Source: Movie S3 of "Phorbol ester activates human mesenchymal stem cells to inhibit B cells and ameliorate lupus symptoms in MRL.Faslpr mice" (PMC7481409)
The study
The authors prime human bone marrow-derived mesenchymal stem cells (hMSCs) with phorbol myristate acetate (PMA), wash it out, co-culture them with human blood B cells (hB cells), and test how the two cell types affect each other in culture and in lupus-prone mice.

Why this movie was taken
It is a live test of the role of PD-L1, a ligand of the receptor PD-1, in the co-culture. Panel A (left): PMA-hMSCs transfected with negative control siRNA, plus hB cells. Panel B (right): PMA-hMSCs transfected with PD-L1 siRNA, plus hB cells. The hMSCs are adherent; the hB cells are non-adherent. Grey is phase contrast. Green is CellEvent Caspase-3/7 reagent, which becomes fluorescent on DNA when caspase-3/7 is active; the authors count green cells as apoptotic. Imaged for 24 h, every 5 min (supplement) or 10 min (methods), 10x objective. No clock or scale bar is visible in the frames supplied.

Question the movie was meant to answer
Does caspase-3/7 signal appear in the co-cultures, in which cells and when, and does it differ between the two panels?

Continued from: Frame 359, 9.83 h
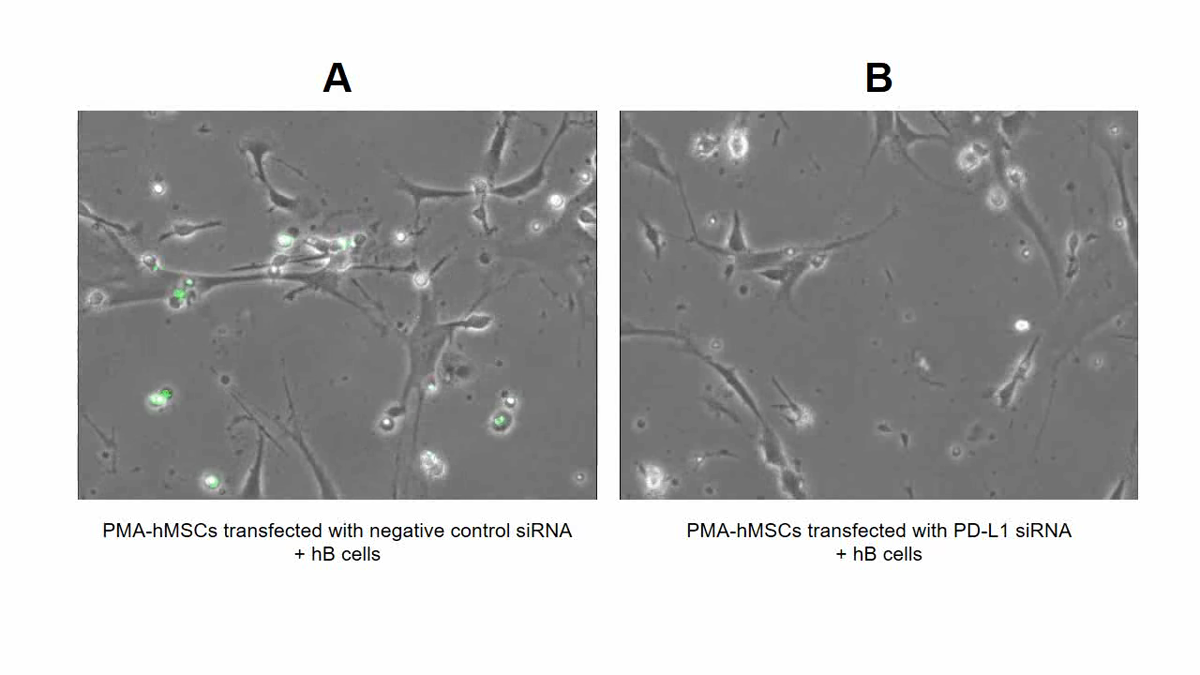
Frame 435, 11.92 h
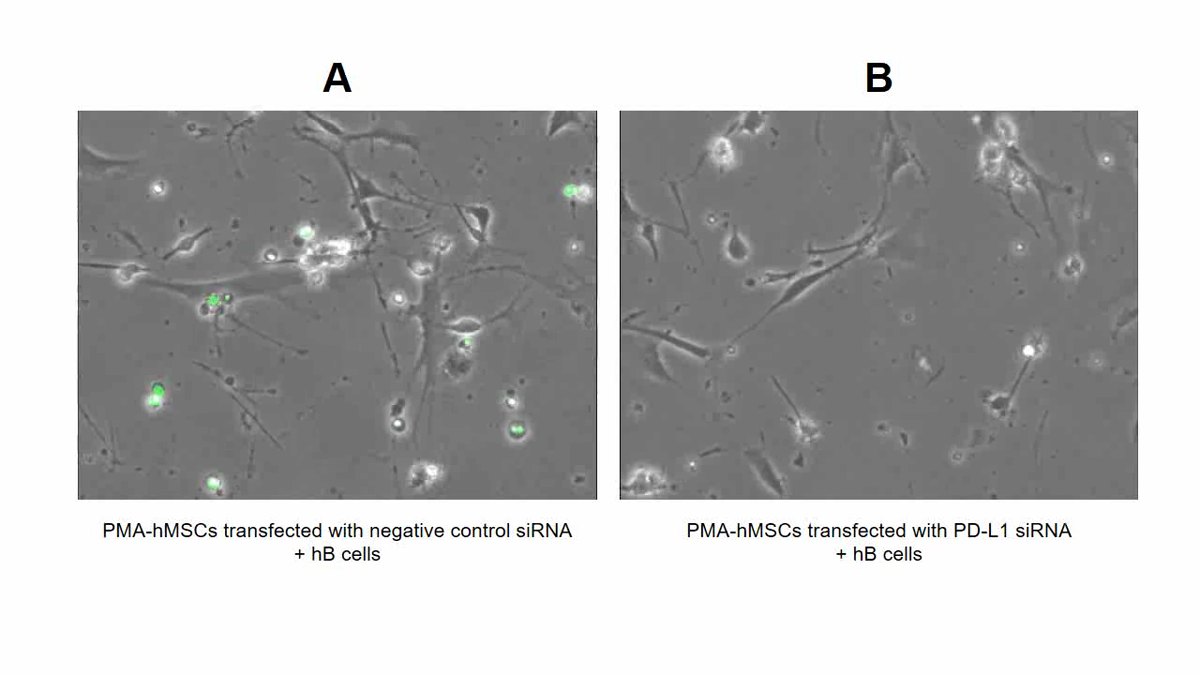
Caspase-3/7 activation continues cell by cell in the control dish. An isolated round cell near the upper right edge is unlabelled at 10.87 h but strongly positive by about 11.1 h, and an unlabelled neighbour then settles against it. The second cell of the right-hand pair becomes faintly positive from about 10.9 h, about two hours after its partner.

The small positive body beside the right-central hMSC is probably not a new death: it appears just as the round cell that has been positive since about 1.5 h leaves the lower end of that hMSC. It moves past the granular remnant to a compact oval cell and stays there, perhaps pulled by living cells.

Contact still does not dictate fate: another round cell on this hMSC stretches into a spindle by about 11.23 h, then shortens, unlabelled. The central cluster tightens into a refractile mass and its right-end signal becomes unclear after about 10.5 h; overlap, focus or loss of a fragment could explain this.

The PD-L1 siRNA dish remains negative as its hMSCs lengthen and round cells gather at upper right. That clustering without activation argues against crowding alone being lethal, but PD-L1's role still rests on one pair of fields.

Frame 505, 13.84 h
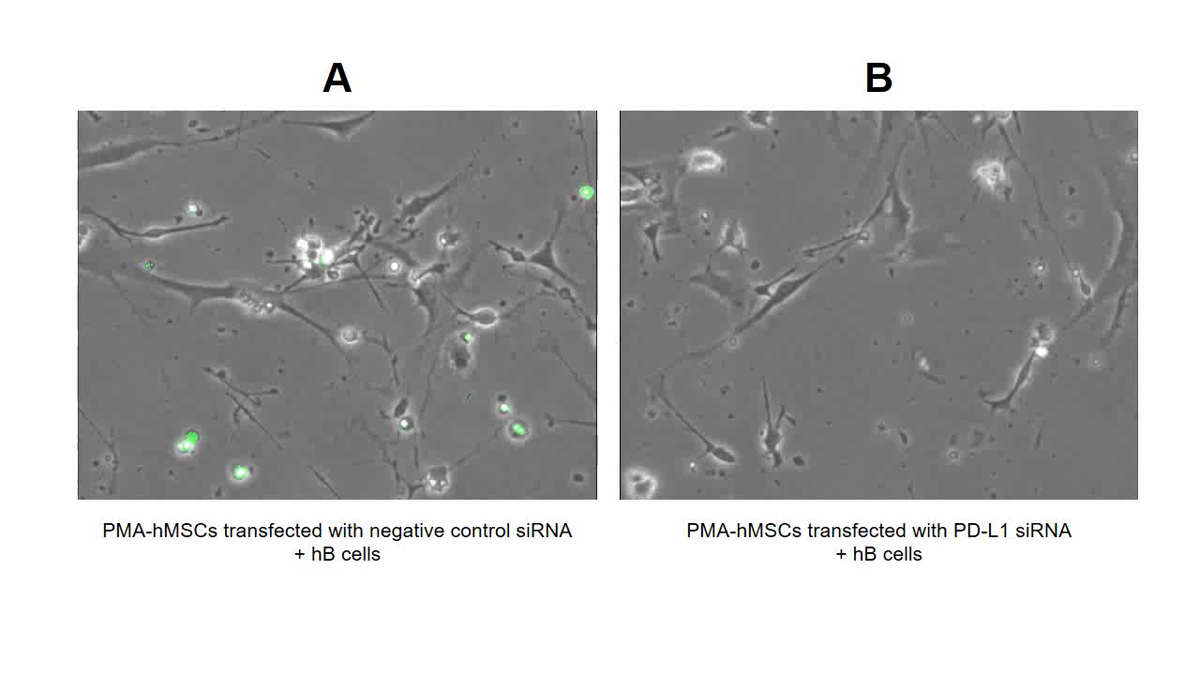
Caspase-3/7 activation continues sparsely in the control dish, but reporter signal is also being lost, so a single snapshot undercounts deaths. The second cell of the right-hand pair, only faint before, becomes firmly positive by about 13.6 h. A small body comes in from the left edge, is positive from about 13.0 h with flickering signal, and moves in above the left-hand hMSC; a positive body also shows at the right edge from about 12.7 h and may have drifted in. The positive material on the left-hand hMSC shifts along it until about 13.7 h, then disappears, leaving unlabelled granules; breakup, detachment or uptake could explain this. A round cell appears to slide along the same hMSC past the dying material, still unlabelled. The left-pair positive cell merges into the central cluster.

The hMSC reaching the cluster from above abruptly retracts between about 13.2 and 13.5 h, probably as its adhesion fails under tension. The lower-left and bottom positive cells shift together while nearby adherent cells stay put, suggesting passive drift.

The PD-L1 siRNA dish remains negative. Its upper-right round cells compact into a refractile mass as the nearby hMSC thins, showing again that aggregation need not activate caspases.

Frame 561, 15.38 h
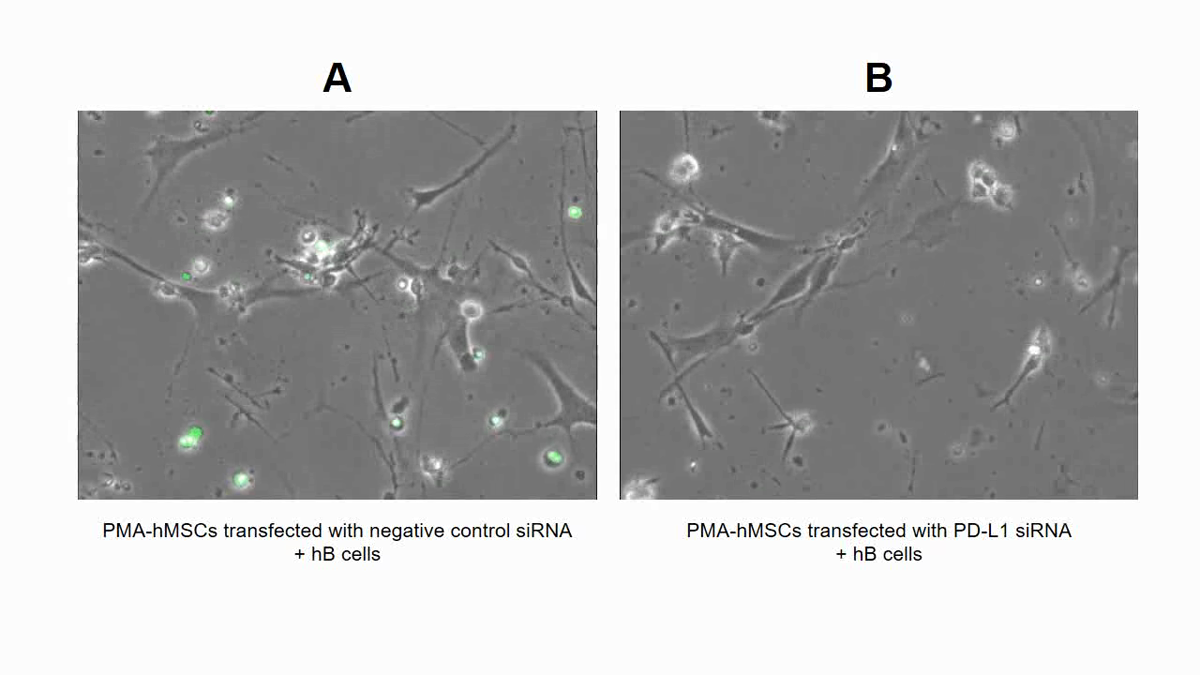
Caspase-3/7 activation reaches two more round cells in the control dish. One lies at the lower central hMSC beside a dark companion; it is at most faint near 14.0 h, positive by about 14.2 h and stays so. It had lingered near that hMSC and the dark body, unlabelled, since about 4 h, so if contact matters here its effect was delayed by hours. The other, beside the upper-left spindle-shaped hMSC and barely tinted at first, is clearly positive by 14.36 h. A positive body also appears at the top edge but may have drifted in. The second cell of the right-hand pair remains positive as the two separate. The central cluster still carries signal as it flattens, though overlap hides which cell it is in.

The stroma remains active. The upper-right hMSC pulls free of the cluster and lengthens, while a round cell at a process tip moves back along the left-hand hMSC, unlabelled. The compact oval cell beside the long-positive body rounds up by 14.86 h without signal, probably through lost adhesion or cortical contraction, so rounding precedes no detectable caspase activity so far.

The PD-L1 siRNA dish stays negative as its hMSCs elongate and overlap. Its refractile mass loosens into separate lobes, which argues for reversible aggregation rather than death.

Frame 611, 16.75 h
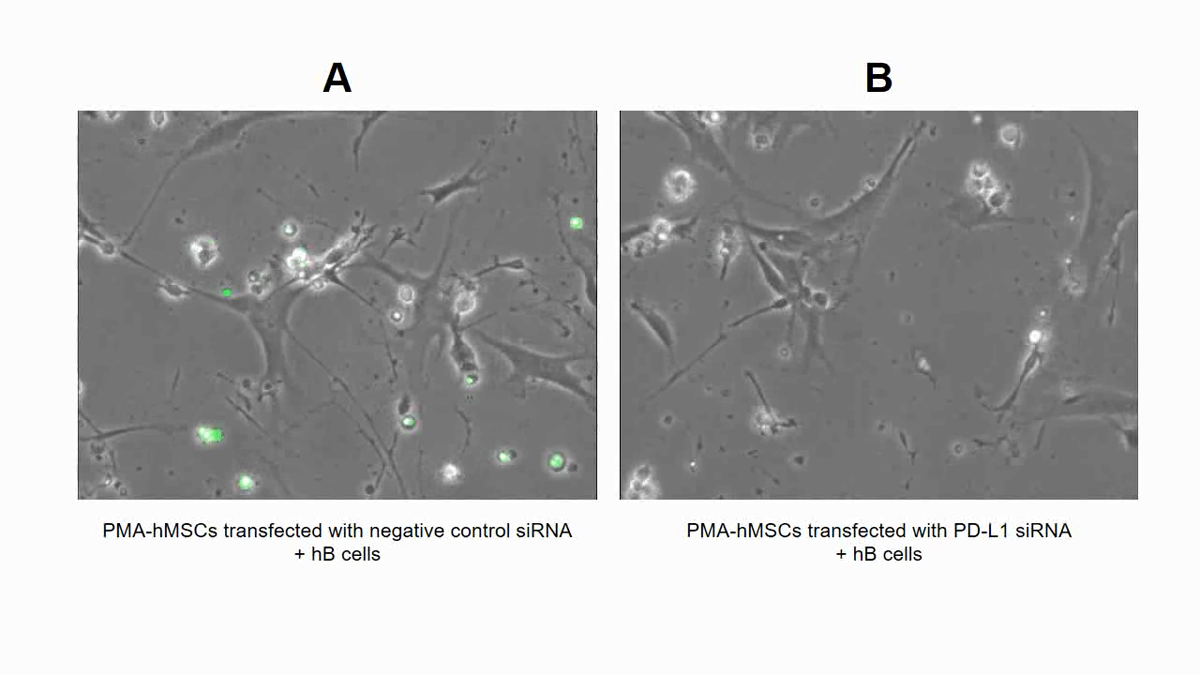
Caspase-3/7 activation probably reaches one more round cell in the control dish. This cell has sat at the upper edge of the central cluster, unlabelled to about 16.06 h, then is tinted by 16.53 h and still tinted at 16.75 h as it stands slightly apart. Its long association with the cluster fits delayed contact signalling, but also soluble factors or damage from dying neighbours.

The positive cell at upper left loses visible signal by 16.75 h, leaving one granular, refractile body; overlap, breakup or uptake by its partner could explain this.

The left-hand hMSC shifts its body and sends a broad process downward, while the small positive body that came in from the left edge near 13 h moves along its edge, probably dragged. The upper-right hMSC shortens abruptly after 16.28 h, likely by adhesion release and actomyosin contraction. Neither is labelled.

The PD-L1 siRNA dish stays negative, although its hMSCs draw into a compact, branched tangle, so marked stromal contraction does not itself signal apoptosis.

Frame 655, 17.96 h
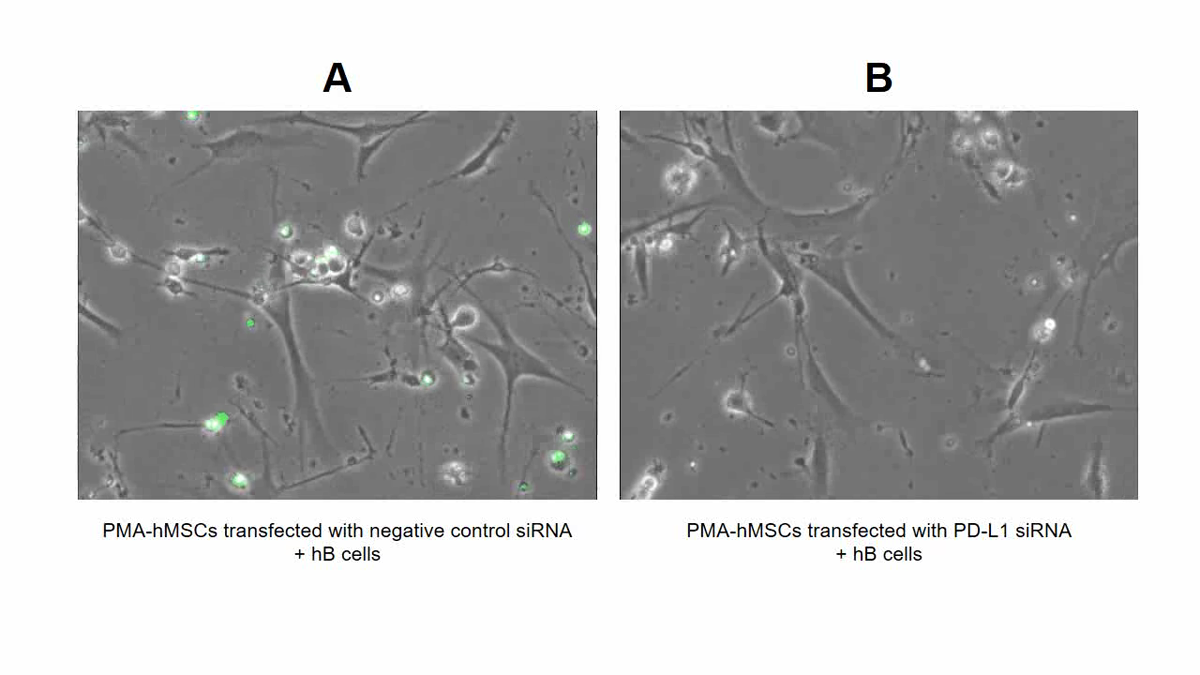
Caspase-3/7 activation in the control dish now shows mostly in cells already committed. The upper-left positive cell regains signal by 17.16 h as its refractile mass separates into an unlabelled round cell and a spiky one that elongates with the positive material on it. That favours overlap or focus, rather than breakup or uptake, for the loss I noted at 16.75 h. The cell at the cluster's upper edge stays positive, firming up that call, and more than one signal shows as the cluster opens into distinct round cells; these could be new deaths or unmasked older ones. Positive bodies at the top and bottom edges may have drifted in.

The left-hand hMSC stretches into a long, unlabelled spindle, and the small positive body that had moved along its edge comes off from about 17.55 h, so that body was probably attached to the surface, not engulfed. The body that left the field near 9.1 h is a different one, and its state stays open.

The PD-L1 siRNA dish remains negative. Its hMSC tangle reopens into long cells and the upper-right mass disperses into round cells, so both were reversible remodelling.

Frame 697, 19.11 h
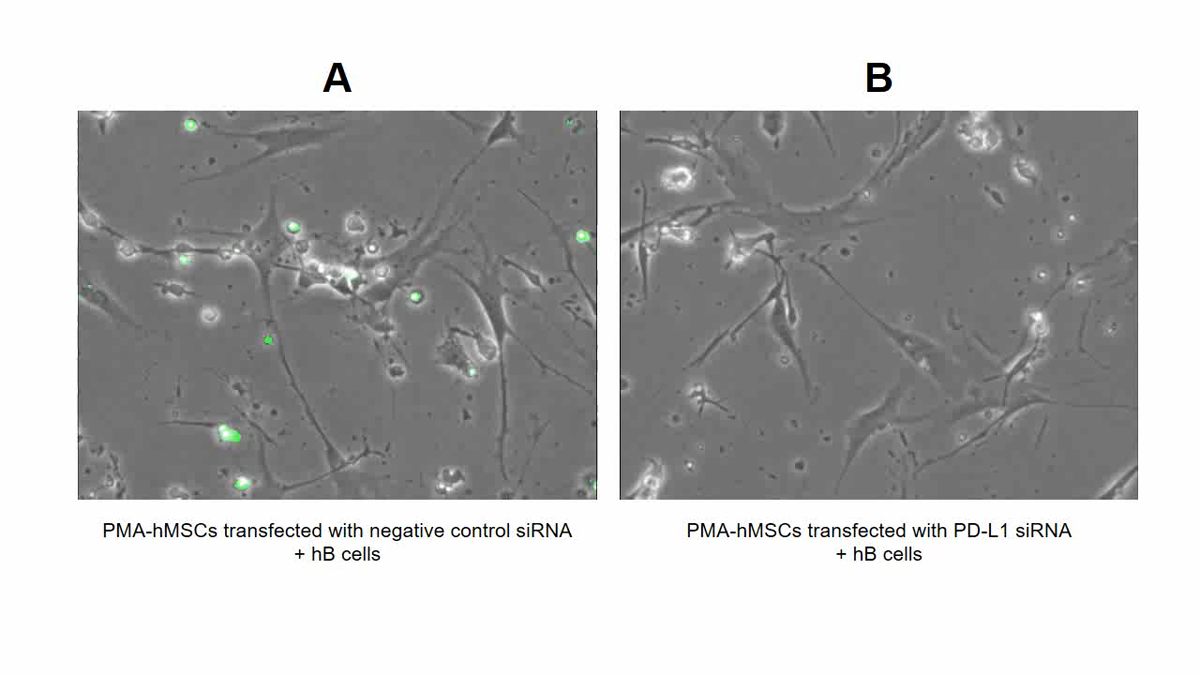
Caspase-3/7 activation in the control dish shows no convincing new event; living cells mostly rearrange those already dying. The positive round cell beside the dark, branched cell below the cluster moves up with it as that cell shortens and migrates. By 19.11 h the round cell appears as an isolated positive cell nearer the cluster, consistent with adhesive towing and then release. The cluster also changes shape along its hMSCs, and its signal shifts without revealing whether another cell has activated caspases.

At left, an unlabelled round cell separates from a spiky neighbour. The hMSC that was stretching into a spindle at 17.96 h, now the central one, thins into a long strand, while the multipolar right-hand hMSC narrows into a spindle; both remain unlabelled, so these probably reflect cytoskeletal remodelling. The lower-right positive pair drifts out at the edge, so field counts can fall without any loss of signal.

The PD-L1 siRNA dish remains negative. Its upper-right round cells regather and an hMSC spreads at lower centre, while a refractile cell at lower left becomes dark and branched. That could be spreading or caspase-independent damage.

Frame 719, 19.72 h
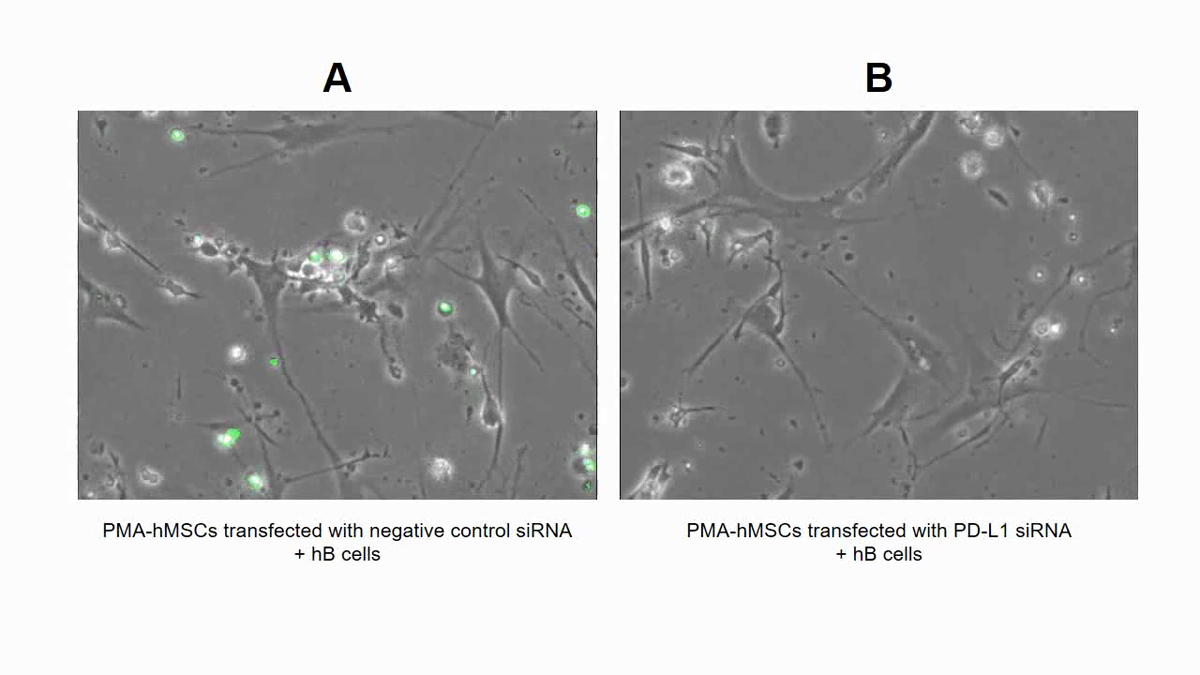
The stroma is again moving cells that were already dying in the control dish, with no convincing new caspase-3/7-positive round cell. The positive cell at the cluster's upper edge sinks into the mass, so the two tinted cells seen there by 19.72 h are probably that cell and the cluster's earlier signal. One spread hMSC at the left margin shows faint speckles of signal, clearest to about 19.4 h and nearly gone by 19.72 h; ingested or attached apoptotic material, or weak activation in the hMSC itself, could explain them, and the cell stays flat.

The taut strand between the left-hand and central hMSCs parts between 19.61 and 19.72 h. Its near side shortens into beaded material beside the central hMSC, probably by adhesion failure and actomyosin recoil, and the positive material on the strand is pulled along with it, still positive. Nearby, the small positive body slides down along the central hMSC. At right, a refractile cell beside the granular one draws out a thin stalk, unlabelled. The lower-right positive bodies come back across the edge from about 19.4 h.

The PD-L1 siRNA dish stays negative. Its upper-right round cells separate again, and the dark branched cell elongates and shifts, favouring spreading over caspase-independent damage.

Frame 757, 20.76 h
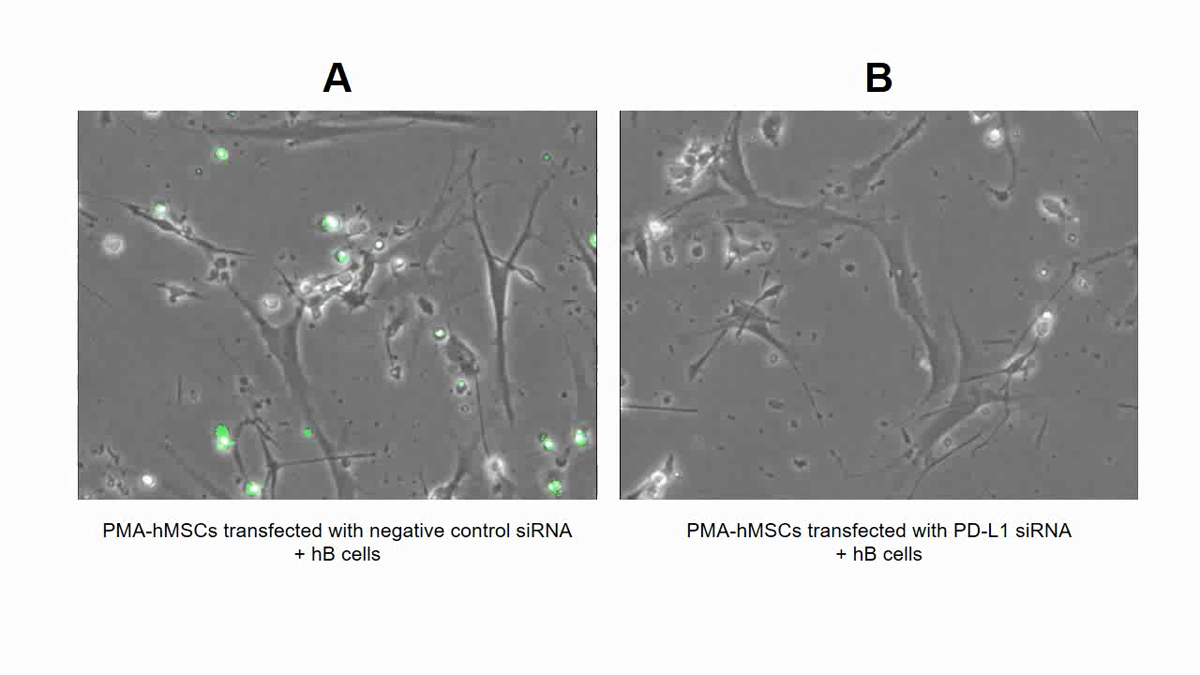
Caspase-3/7 activation in the control dish shows no convincing new death in a round cell. The body at the lower edge of the granular cell is the long-positive one that has stayed with its neighbours for about ten hours, its signal varying as it moves. The central cluster opens, leaving two separate positive round cells from about 20.07 h, which confirms that its signal came from more than one cell. The spread hMSC at the left margin is again faintly speckled near 19.9 to 20.0 h, still flat, before it withdraws toward the edge.

The beaded material left after the strand parted re-extends into a spindle by 20.40 h and migrates away with the positive material on it. Reattachment and renewed protrusion suggest a living cell carrying dying material.

An unlabelled round cell reaches the central hMSC near 20.40 h, moves up beside it and remains negative, so this contact has no immediate effect. The central hMSC broadens again, while positive bodies entering at lower right probably represent drift.

The PD-L1 siRNA dish has no clear positive as its hMSCs elongate into a near-continuous arc and upper-left round cells tighten into a mass. A bright refractile body that has ridden the right-hand stroma since about 10 h picks up a faint tint from about 20.4 h, too weak to call.

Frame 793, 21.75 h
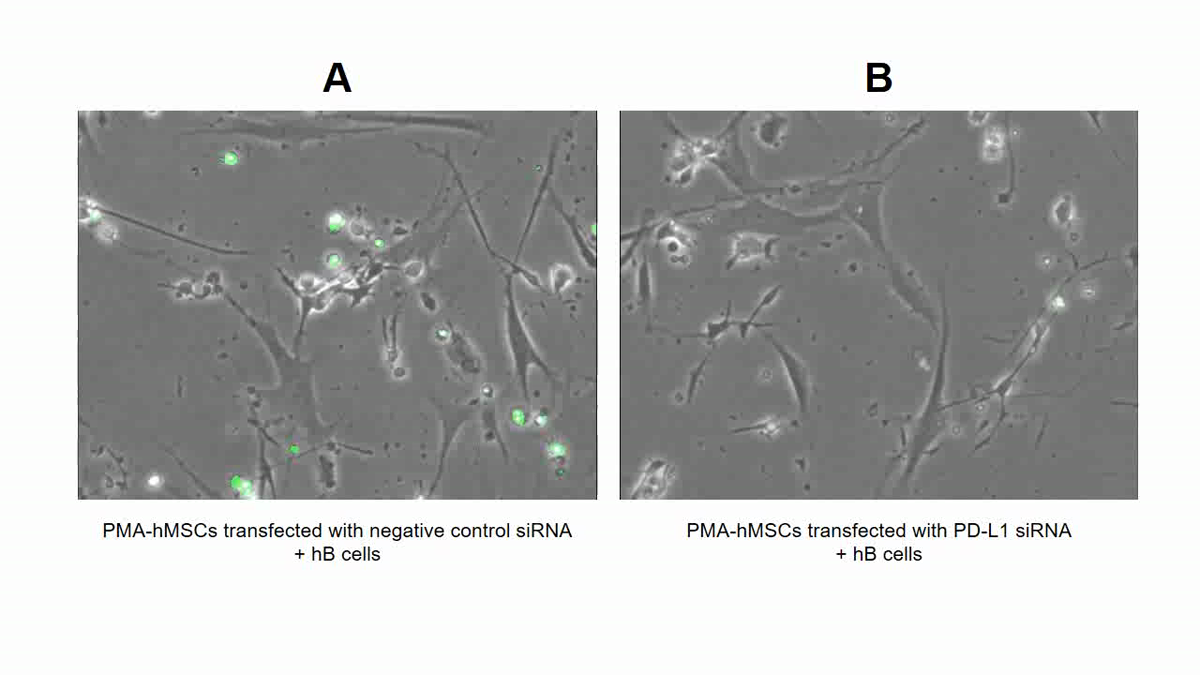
Caspase-3/7 activation reaches one more small round body in the control dish. It sits at the right end of the central cluster, refractile and unlabelled at 20.76 h, then positive from 20.92 h. That quick onset in place favours local activation over drift, though its small size leaves a shrunken cell or fragment possible.

A living cell again moves a dying one. The refractile cell with the stalk meets a positive cell near the lower edge by 21.09 h, carries it upward, then leaves it behind by 21.42 h. Its stalk parts from the granular cell by 21.58 h as it keeps moving, unlabelled. This fits adhesive towing, and such fast travel argues that its rounded form is not death. Another round cell slides down the central hMSC without signal until it becomes indistinct.

The PD-L1 siRNA dish has no clearly positive cell; a refractile body on the right-hand stroma may be faintly tinted. Its left-hand branched tangle separates into individual cells, consistent with active migration.

